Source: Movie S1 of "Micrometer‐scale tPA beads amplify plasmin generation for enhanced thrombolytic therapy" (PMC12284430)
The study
The authors attach the clot-dissolving enzyme tPA, which converts plasminogen to plasmin, a protease that cuts fibrin, to beads 0.1 or 1.0 µm in diameter. They compare these beads with free tPA in fibrin gels and in a mouse stroke model.

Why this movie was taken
It is part of the single-bead experiments, in which beads are mixed into the gel at high dilution so that there is about one per field of view. This gel holds a 1.0 µm tPA bead. It is a cell-free, purified system of fibrinogen, thrombin and plasminogen, without antiplasmin, at 20°C. The grey signal is fibrin, labelled with Alexa Fluor 647 fibrinogen (1:25 labelled to unlabelled); brighter means more labelled fibrin. The bead has no separate colour in this view. Single panel, spinning-disk confocal, 60x oil objective, one frame every 10 s. The printed clock (h:min:s) runs from 00:25:00 to 01:46:10; the paper counts time from mixing. Scale bar 20 µm.

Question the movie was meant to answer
What happens to the fibrin network around a single tPA bead over time, where, and at what rate?

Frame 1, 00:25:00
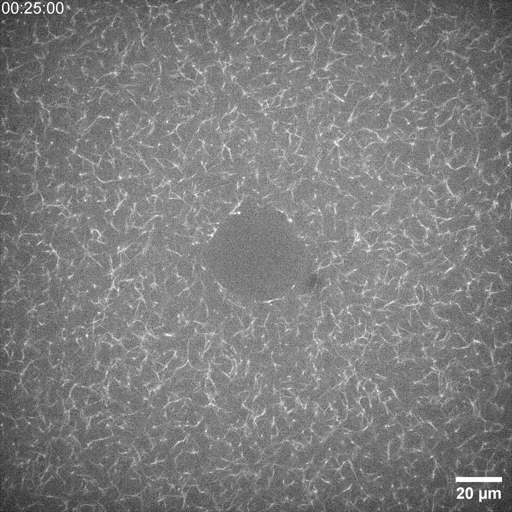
Thrombin has clipped fibrinogen into fibrin monomers, which have assembled into a branched network of fibres, with plasminogen distributed through the gel. tPA converts plasminogen to plasmin, and is known from other work to do so far faster when both are bound to fibrin. Plasmin then cuts the fibres after lysines and arginines, exposing C-terminal lysines that bind more plasminogen. Here the tPA is confined to one bead, but the plasmin it makes can leave, and no antiplasmin is present to neutralise it. The experiment therefore asks how far and how fast a point source of activation can clear fibrin.

At 25 min the network is already formed and lysis is probably well under way. Labelled fibres fill the field at fairly even density, except for a roughly round, fibre-free cavity about 45 µm across, dozens of bead diameters wide. Fibrin has thus been lost well beyond the bead's surface, as expected if diffusing plasmin does the cutting. The edge is sharp, with intact mesh just outside and a few bright strands along it, perhaps partly cut fibres that have collapsed together. The haze inside may include soluble labelled fragments. The bead itself cannot be identified, and one frame cannot exclude a pre-existing gel defect; outward growth would argue for lysis.

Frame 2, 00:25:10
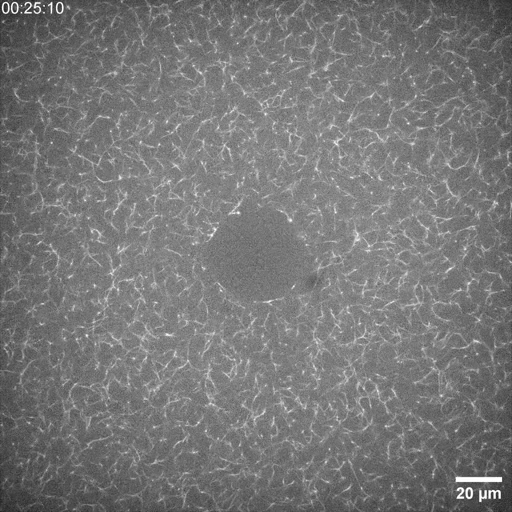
The fibrin network did not visibly change in these 10 s. The cavity edge lies where it was, and the same bright strands and knots still sit along it, so this fibrin probably remains tethered to the intact mesh behind. Some fibres away from the edge look crisper or fainter, most simply because of a slight focus shift, so this is not evidence of new assembly or cutting.

The stillness does not argue against lysis. If the cavity had grown steadily from a point since mixing, its roughly 22 µm radius would mean an average of just under 1 µm per minute, or about 0.15 µm in 10 s, too little to see here. A plasmin-driven front needs many cuts to sever each fibre, so it could be advancing unseen. The pair rules out only rapid opening, such as a tear spreading by several micrometres, and a pre-existing defect remains possible.

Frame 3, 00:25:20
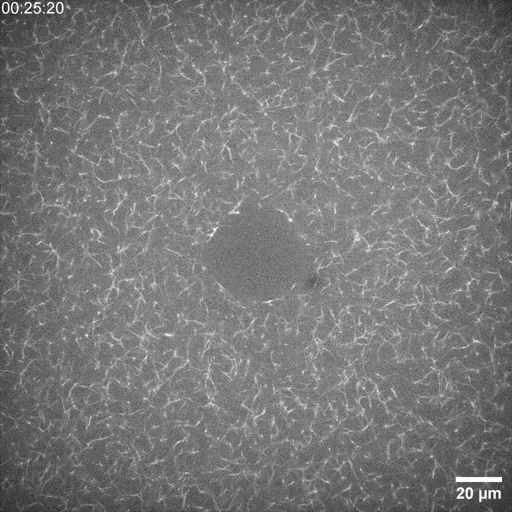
The fibrin network again held its shape over these 10 s. The cavity boundary and the bright fibrin along it stay in place. A strand end at the right edge looks crisper, but it is within the flicker caused by focus, so it is not evidence of a cut or a recoil. Across 20 s the border fibrin has neither sprung back nor drifted into the cleared space, which suggests it is still anchored and not under enough tension to tear the gel open. Slow enzymatic erosion remains compatible with this, but is not yet shown.

One feature deserves adding: a small patch just at the cavity's lower right margin is darker than the cavity itself, in both frames, and looks rounder now. It must hold less label than the surrounding haze or be shaded by something. It could be the out-of-focus bead or debris, but this view cannot identify it. If it is the bead, its nearly fixed position would suggest it is still held by fibrin, since a free 1 µm bead in watery fluid should wander micrometres in 10 s.

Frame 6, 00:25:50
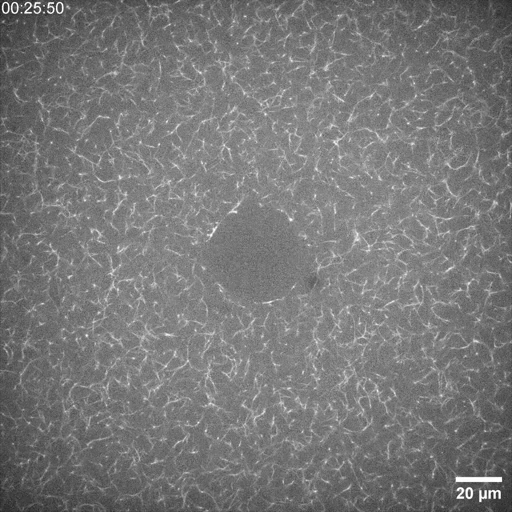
The fibrin lining the cavity is probably creeping outward, very slowly. Over these 30 s the bright strands at the bottom and upper left and the knot at the upper right each shift about 0.3 µm away from the cavity, while fibres in the intact mesh keep their places apart from a slight drift shared by the whole gel. Each shift alone is close to the frame-to-frame flicker, but all three point outward, which flicker or drift would not produce. The pace, roughly half a micrometre per minute, is what slow plasmin erosion would give and hardly what a static defect would. Plasmin is probably weakening the fibres that still hold this border fibrin inward, so that the mesh outside draws it back. No strand has visibly parted and there is no burst of clearing.

The dark patch on the lower right margin keeps its place while its sharpness and outline vary, so its rounder look noted earlier was probably focus flicker. Its fixed position suggests something held by the gel, or a static shadow, rather than a freely diffusing bead.

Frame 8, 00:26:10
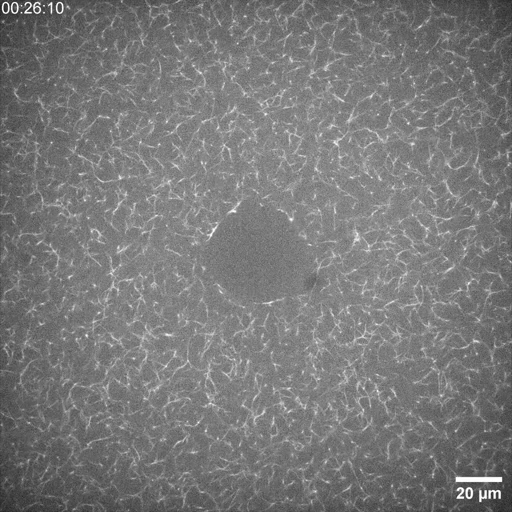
The fibrin border has given way at one place, the first abrupt change in the movie. At the lower right margin, the strand that closed off the cavity still slanted up toward the dark patch at 00:26:00. By 00:26:10 it lies roughly 4 µm farther out, nearly in line with the bottom edge, and the fibre-free space now reaches the dark patch. The rest of the border moved half a micrometre or less, so this is neither focus flicker nor whole-gel drift.

A jump within 10 s is far too fast for steady erosion at about 1 µm per minute. More likely, plasmin had been weakening the fibres until a last connection parted and the released strand was pulled back by the mesh outside. Fibrin fibres are known to polymerise under tension and to snap once enough of their cross-section has been cut (PMC11703044). This further weakens the static-defect reading and my earlier suggestion that border tension was low. Clearing beside the dark patch fits a bead held there, where plasmin would be most concentrated, but its identity remains a guess.

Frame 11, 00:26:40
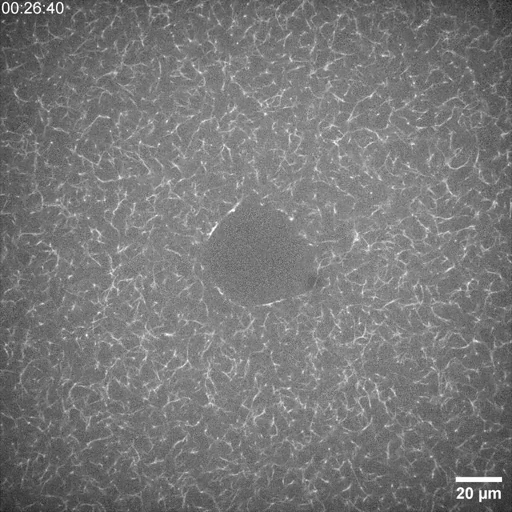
The fibrin border does not spring back after the break; it keeps yielding slowly. Over these 30 s the released bottom strand, the lower left strand and the upper left strands each moved another 0.4 to 0.7 µm outward, while intact fibres just below and beside the cavity stayed where they were. The fibre-free space still reaches the dark patch. A focus change would probably have reversed, so the loss looks lasting, as expected if plasmin cut the connection.

The outward creep on several flanks, not only beside the break, suggests that plasmin is weakening the fibres all round and that the mesh outside is drawing the loosened border fibrin back. Clearing here therefore seems to combine a slow, continuous retreat with at least one sudden failure, when a weakened link parts and the fibrin rearranges at once. One break cannot establish how often this happens. The dark patch did not move with the strands, so whatever it is, the border fibrin does not carry it.

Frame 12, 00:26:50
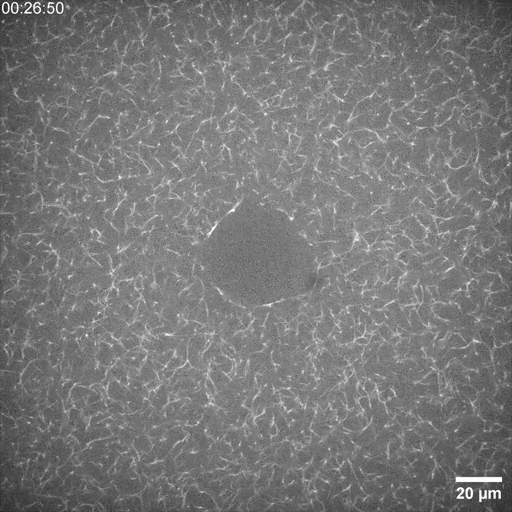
The fibrin network changed little in these 10 s. The bottom, lower left and upper left border strands moved outward by only about 0.2 to 0.3 µm, close to the limit of detection but in line with the slow retreat of the last minute. No new fibre parted, and the intact mesh behind the border kept its place.

Forty seconds after the break, no neighbouring connection has visibly failed in turn. The load the strand dropped was therefore probably shared among enough intact fibres to avoid a chain of failures, so the border retreats gradually as plasmin weakens them together. Further sudden opening would have to wait until another single link becomes the weakest. The dark patch also stays at the margin, its identity still unresolved.

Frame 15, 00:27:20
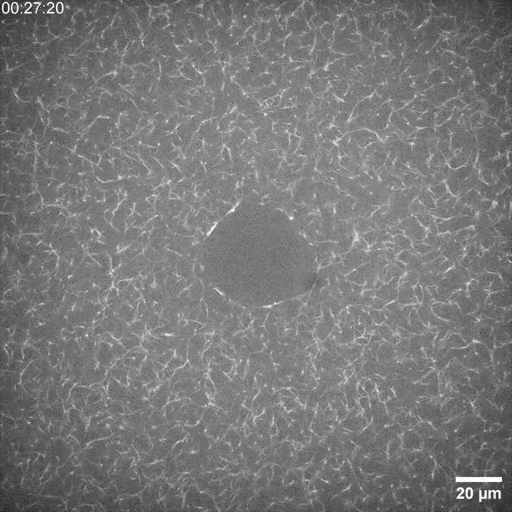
The fibrin border keeps retreating slowly, with no new jump. Over these 30 s the bottom strand moved about 0.7 µm outward and the lower left and upper left strands about 0.5 µm, while the intact mesh just outside stayed in place. The border fibrin is therefore being carried back into that mesh while remaining attached to it, as expected if plasmin keeps loosening its inner connections. The pace on these flanks is about 1 µm per minute, similar to the lifetime average estimated earlier.

The strands also remain bright and continuous as they move. They have not simply dissolved from the cavity side; partly cut fibrin is probably gathering along the edge. The stretch toward the dark patch varies in sharpness but stays connected, so there is no sign that plasmin has severed it. The break at 00:26:10, now 70 s ago, thus remains the only sudden failure so far.

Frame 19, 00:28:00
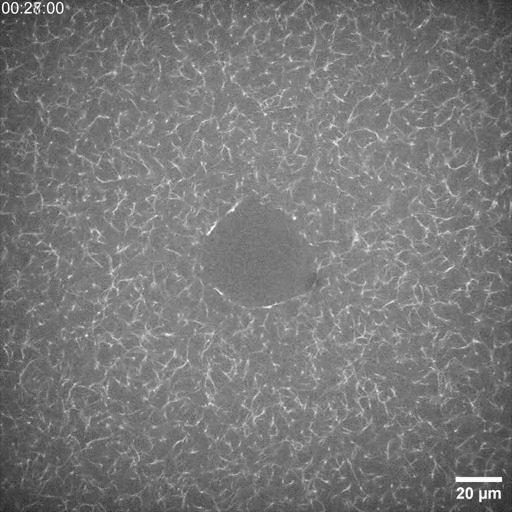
The fibrin border has probably yielded at a second place, by a smaller amount. The bright knot at the upper right moved about 1.5 µm outward, mostly between 00:27:30 and 00:27:40, became more compact and did not spring back by 00:28:00. The strand end just below it and the upper left strands held position, so whole-gel drift is unlikely. Plasmin probably severed or weakened a fibre holding the knot toward the cavity, letting the outer mesh pull it back, although local slackening of the network could do the same.

This gives modest support to stepwise clearing. It lies on the far side of the cavity's right flank from the first break, so plasmin activity is probably not confined to fibrin beside the dark patch, whose identity is still unresolved.

The released strand reads as continuous toward the dark patch again, so its earlier fading was probably focus flicker rather than thinning by plasmin.

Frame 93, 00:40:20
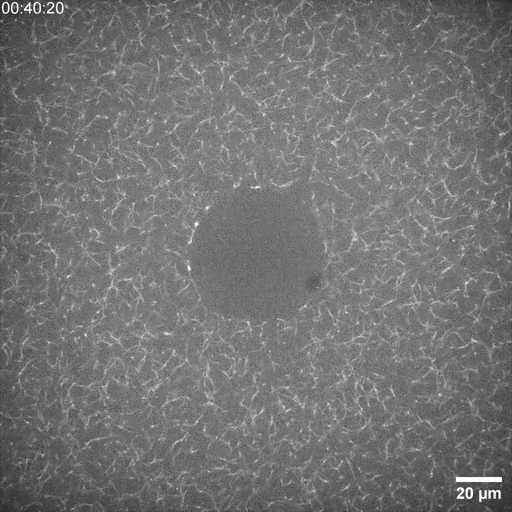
Lysis has now clearly enlarged the cavity, which rules out a purely static gel defect. Its equivalent radius grew from about 23 to 28 µm in just over 12 min, between 0.4 and 0.5 µm per minute and slower than my earlier lifetime average.

The border was lost partly in steps. The bright bottom strand dwindled and was gone by about 00:30:20. The lower left strand shrank to a short bright knot that lingered for minutes and then vanished between 00:33:20 and 00:33:40, which opened the cavity there by roughly 4 µm. Elsewhere, strands moved outward gradually. Plasmin therefore seems to wear down the border all round, with local jumps when a last strand dissolves or parts.

The cavity is rounder and its centre has barely moved, with the largest gains at the former flattened flanks. Fibres farther out kept their positions apart from a small drift common to the whole gel, so this is loss at the border rather than retraction of the gel. Compact bright knots at the top and left are probably partly cut fibres gathered at the front.

The dark patch stayed put as the border passed it, and clearing was not greatest there. This weakens my guess that it is the bead. Plasmin could mix across the cavity in seconds, however, so the shape cannot locate its source.

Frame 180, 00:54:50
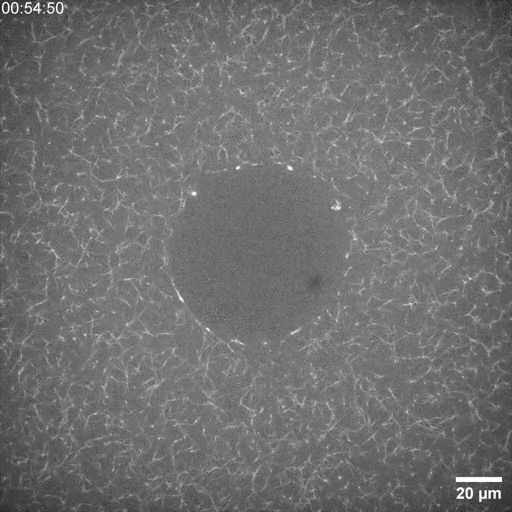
Plasmin has kept clearing fibrin outward, and the front has sped up somewhat. The cavity's equivalent radius grew from about 28 to 37 µm in 14.5 min, roughly 0.6 µm per minute against 0.4 to 0.5 before. Plasmin made by the bead probably accumulates without antiplasmin, and newly exposed lysines may recruit more plasminogen, though two intervals cannot establish a law.

The border shows what happens to cut fibrin. On the upper right flank a hazy span of border fibrin gave way near 00:41:40. The part above it stayed attached, became a short bright bar and by about 00:51 had crumpled into a compact clump. Fibrin released by plasmin is thus gathered before it dissolves, probably because attachments to the outer mesh draw it back.

The centre stayed put and the border retreated in all directions, as expected from a source near that axis, possibly outside this plane. On the right, a fibre junction that lay in intact mesh now sits at the border, having moved little more than the whole gel drifted, so the front reached it by removing fibrin.

The dark patch, now about 10 µm inside the cavity, has not moved, not even with the gel's drift of about 1 µm. Fibrin in this plane therefore does not hold it, contrary to my earlier suggestion; a fixed shadow or something stuck to glass is likelier.

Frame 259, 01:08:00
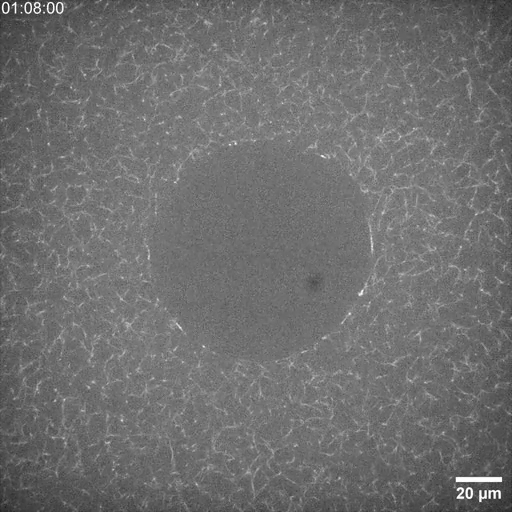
Plasmin has kept eating the fibrin back in all directions, and the front is still gaining speed slightly. The cavity's equivalent radius grew from about 37 to 47 µm in just over 13 min, roughly 0.75 µm per minute against 0.6 before. A faster pace along a longer border means clearly more fibrin cleared per minute. Plasmin supply is therefore probably more than keeping up, perhaps because plasmin persists without antiplasmin and cut fibres recruit more plasminogen.

The centre stayed nearly put and the outline is still nearly round. The large upper knots met different fates. The upper right clump shrank piece by piece and had gone by about 00:59, so plasmin finishes even compact fibrin within minutes. The knots along the top edge were carried outward with the border. On the right, the mesh at the old junction was drawn up from about 00:59 into a straight bright strand, which then moved outward with the front, by about 1 µm in the last 100 s. A lower right knot also shifted and dimmed. Some partly cut fibrin is thus carried back before it dissolves.

Fibres look fainter even far away, and by about the same amount at all distances from the front. Bleaching or focus explains that most simply, so widespread thinning by plasmin is unproven.

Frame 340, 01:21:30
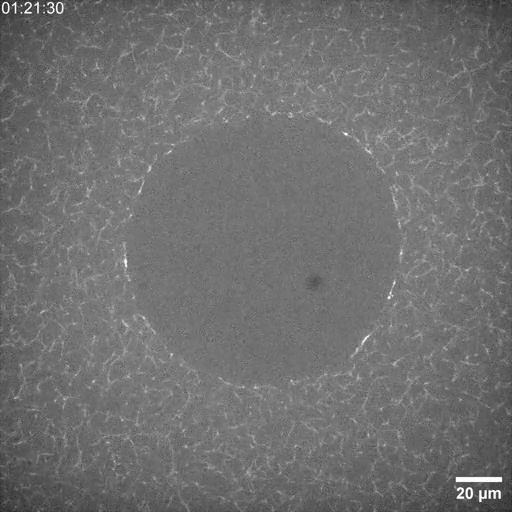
Plasmin is still clearing fibrin on all sides, at nearly the same pace: the cavity's equivalent radius grew from about 47 to 58 µm in 13.5 min, roughly 0.8 µm per minute against 0.75, a difference within measurement error. Even so, the cleared area in this plane is growing faster as the border lengthens, so active plasmin has probably kept accumulating rather than being diluted away.

The front stays circular, centred and narrow. A looped cluster of fibres at the upper right kept its shape and almost its place until the border came up to it. Mesh more than about 20 µm ahead has hardly moved, but fibres 6 to 9 µm ahead now lie roughly 1 µm farther out than at 00:54:50, and the fibrin in the last few micrometres is visibly denser. Plasmin probably binds and cuts mostly the first fibrin it meets, and the mesh just beyond is then drawn outward as its inner attachments go.

Over the last 100 s, border knots on several sides moved outward 1 to 2 µm, roughly matching the front, while a strand on the upper right flank lost its continuity. This supports partly cut fibrin being carried back by its remaining attachments before dissolving. The stationary dark patch still does not track the lysis.

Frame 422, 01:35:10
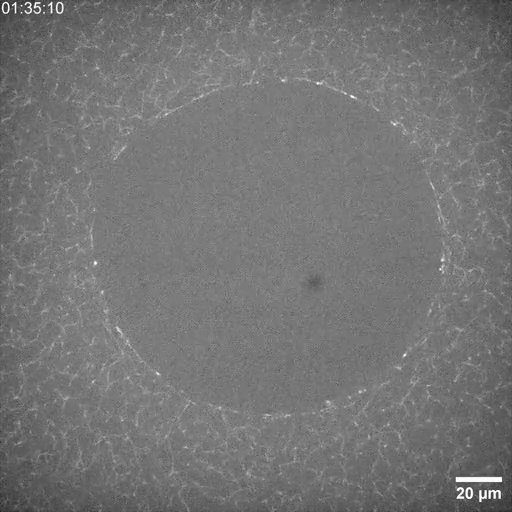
Plasmin is clearing fibrin clearly faster. The cavity's equivalent radius grew from about 58 to 73 µm in just under 14 min, roughly 1.1 µm per minute against 0.8 before, so the acceleration is real. Cleared area per minute is about six times that of the 28–40 min interval, although clock time is less than three times later. Steady plasmin output from the bead would probably not suffice if plasmin amount sets the pace. Feedback is likely, with new C-terminal lysines binding more plasminogen, though tPA leaking from the bead could also contribute.

Mechanics adds to the advance. The border did not just dissolve the looped upper right cluster: its fibres were carried outward by roughly 6 to 8 µm as the front arrived, gathering into bright knots on the edge. All round, fibres 6 to 9 µm ahead now lie over 2 µm farther out than at 00:54:50, while distant mesh has hardly moved. The surrounding network probably pulls loosened fibrin back under its own tension.

On the right flank a border strand parted between 01:34:30 and 01:34:40. Its freed end briefly projected inward, then was drawn back into compact knots at the edge by 01:35:00. This directly supports knots forming from cut fibres that recoil or collapse while still attached to the mesh.

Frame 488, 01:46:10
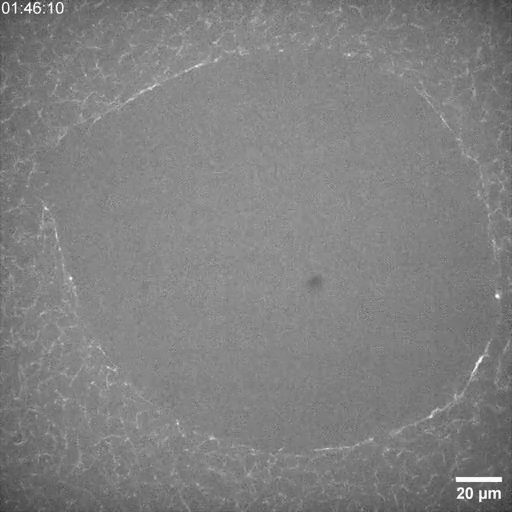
Plasmin is clearing fibrin faster still. The cavity's equivalent radius grew from about 73 to 90 µm in 11 min, roughly 1.5 µm per minute against 1.1 before, and cleared area per minute rose by about 70%. That strengthens the case for feedback or accumulating plasmin over fixed output. Part of the advance is mechanical, however: in every direction fibres within several micrometres of the border are swept outward and pile up before they are lost, while mesh more than 20 µm ahead barely moves.

The front is no longer the circle I described earlier. It advanced about 23 µm on the right and lower right, but only 12 to 15 µm at the top and lower left, while long, straight strands line the upper left and left. Local fibre density or tension probably now shapes the border.

On the right flank, a border connection parts between 01:44:30 and 01:45:00. The strand above gathers into a bright knot, and the open mesh below collapses into a dense cord by 01:46:10. Cut fibrin is thus compacted before it dissolves. The cavity haze looks brighter, but the intact gel at the corners has brightened almost as much, so the rise cannot be assigned to soluble fragments in the cavity.

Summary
Thrombin has built fibrin from fibrinogen. tPA on a bead converts plasminogen to plasmin, which without antiplasmin can spread and keep cutting fibres. At 00:25:00 the gel already had a fibre-free cavity of about 22 µm radius. In the next 3 min its border strands crept outward by 1.5 to 2 µm while the intact mesh stayed put, and connections gave way at 00:26:10 and, probably, by 00:27:40. The cavity reached roughly 28 µm at 00:40:20, 47 µm at 01:08:00 and 90 µm at 01:46:10.

The lysis front accelerated from 0.4–0.5 to 1.5 µm per minute. Mesh more than about 20 µm ahead hardly moves and dims only gradually, equally at all distances, which bleaching or focus could explain. Closer in, fibres are displaced outward, about 1 µm at 6 to 9 µm ahead by 01:21:30 and over 2 µm later, and become denser in the last few micrometres before they are lost. Plasmin therefore probably acts mostly in a narrow border zone, where cut fibrin recoils and compacts. The late border became irregular, with long straight strands.

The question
Fibrin around the presumed bead was cleared outward from a cavity whose border retreated on all sides, at 0.4–0.5 µm per minute (00:28–00:40), 0.6 (to 00:54:50), 0.75 (to 01:08), 0.8 (to 01:21:30), 1.1 (to 01:35:10) and 1.5 (to 01:46:10). These are border speeds and include some outward pull of the fibrin as well as its removal. The kymograph and the 00:27:20, 01:08:00 and 01:46:10 frames show this best.

The movie answers what and where clearly for this plane, and gives a good rate for one cavity. It answers the causal part only partly: the bead is never identified, the dark patch follows neither the lysis nor the gel's drift, plasmin is unseen, the first 25 minutes are missing, and there is no bead-free control or replicate.

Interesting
The front accelerates. I am confident of the speed-up, less of its cause: accumulating plasmin, new lysine sites, leaking tPA or mechanical failure. Compare carboxypeptidase B treatment, which removes C-terminal lysines, with added antiplasmin, and assay tPA released from washed beads. Carboxypeptidase B needs care: it blunts plasmin generation but can also help plasmin penetrate a clot surface (PMC3891004).

Cut fibrin recoils and compacts at the border, as when strands parted near 00:41:40 and 01:34:40, and the mesh just ahead is drawn outward. I am confident that it gathers and moves, but less that pre-existing tension drives it, although fibrin fibres are known to form under tension (PMC11703044). Dense fibrin could slow plasmin locally, and straight late strands might persist because they are stretched. Laser-cut fibres without tPA to measure recoil, and compare lysis at different gel strains.

The starting cavity is larger than the next interval's rate predicts: about 22 µm by 25 minutes implies an average near 0.9 µm per minute, then 0.4–0.5. Early plasmin may have cut fibrinogen before the gel set, or a defect was present. This is a guess. Image from mixing, with inactive-tPA beads as controls.

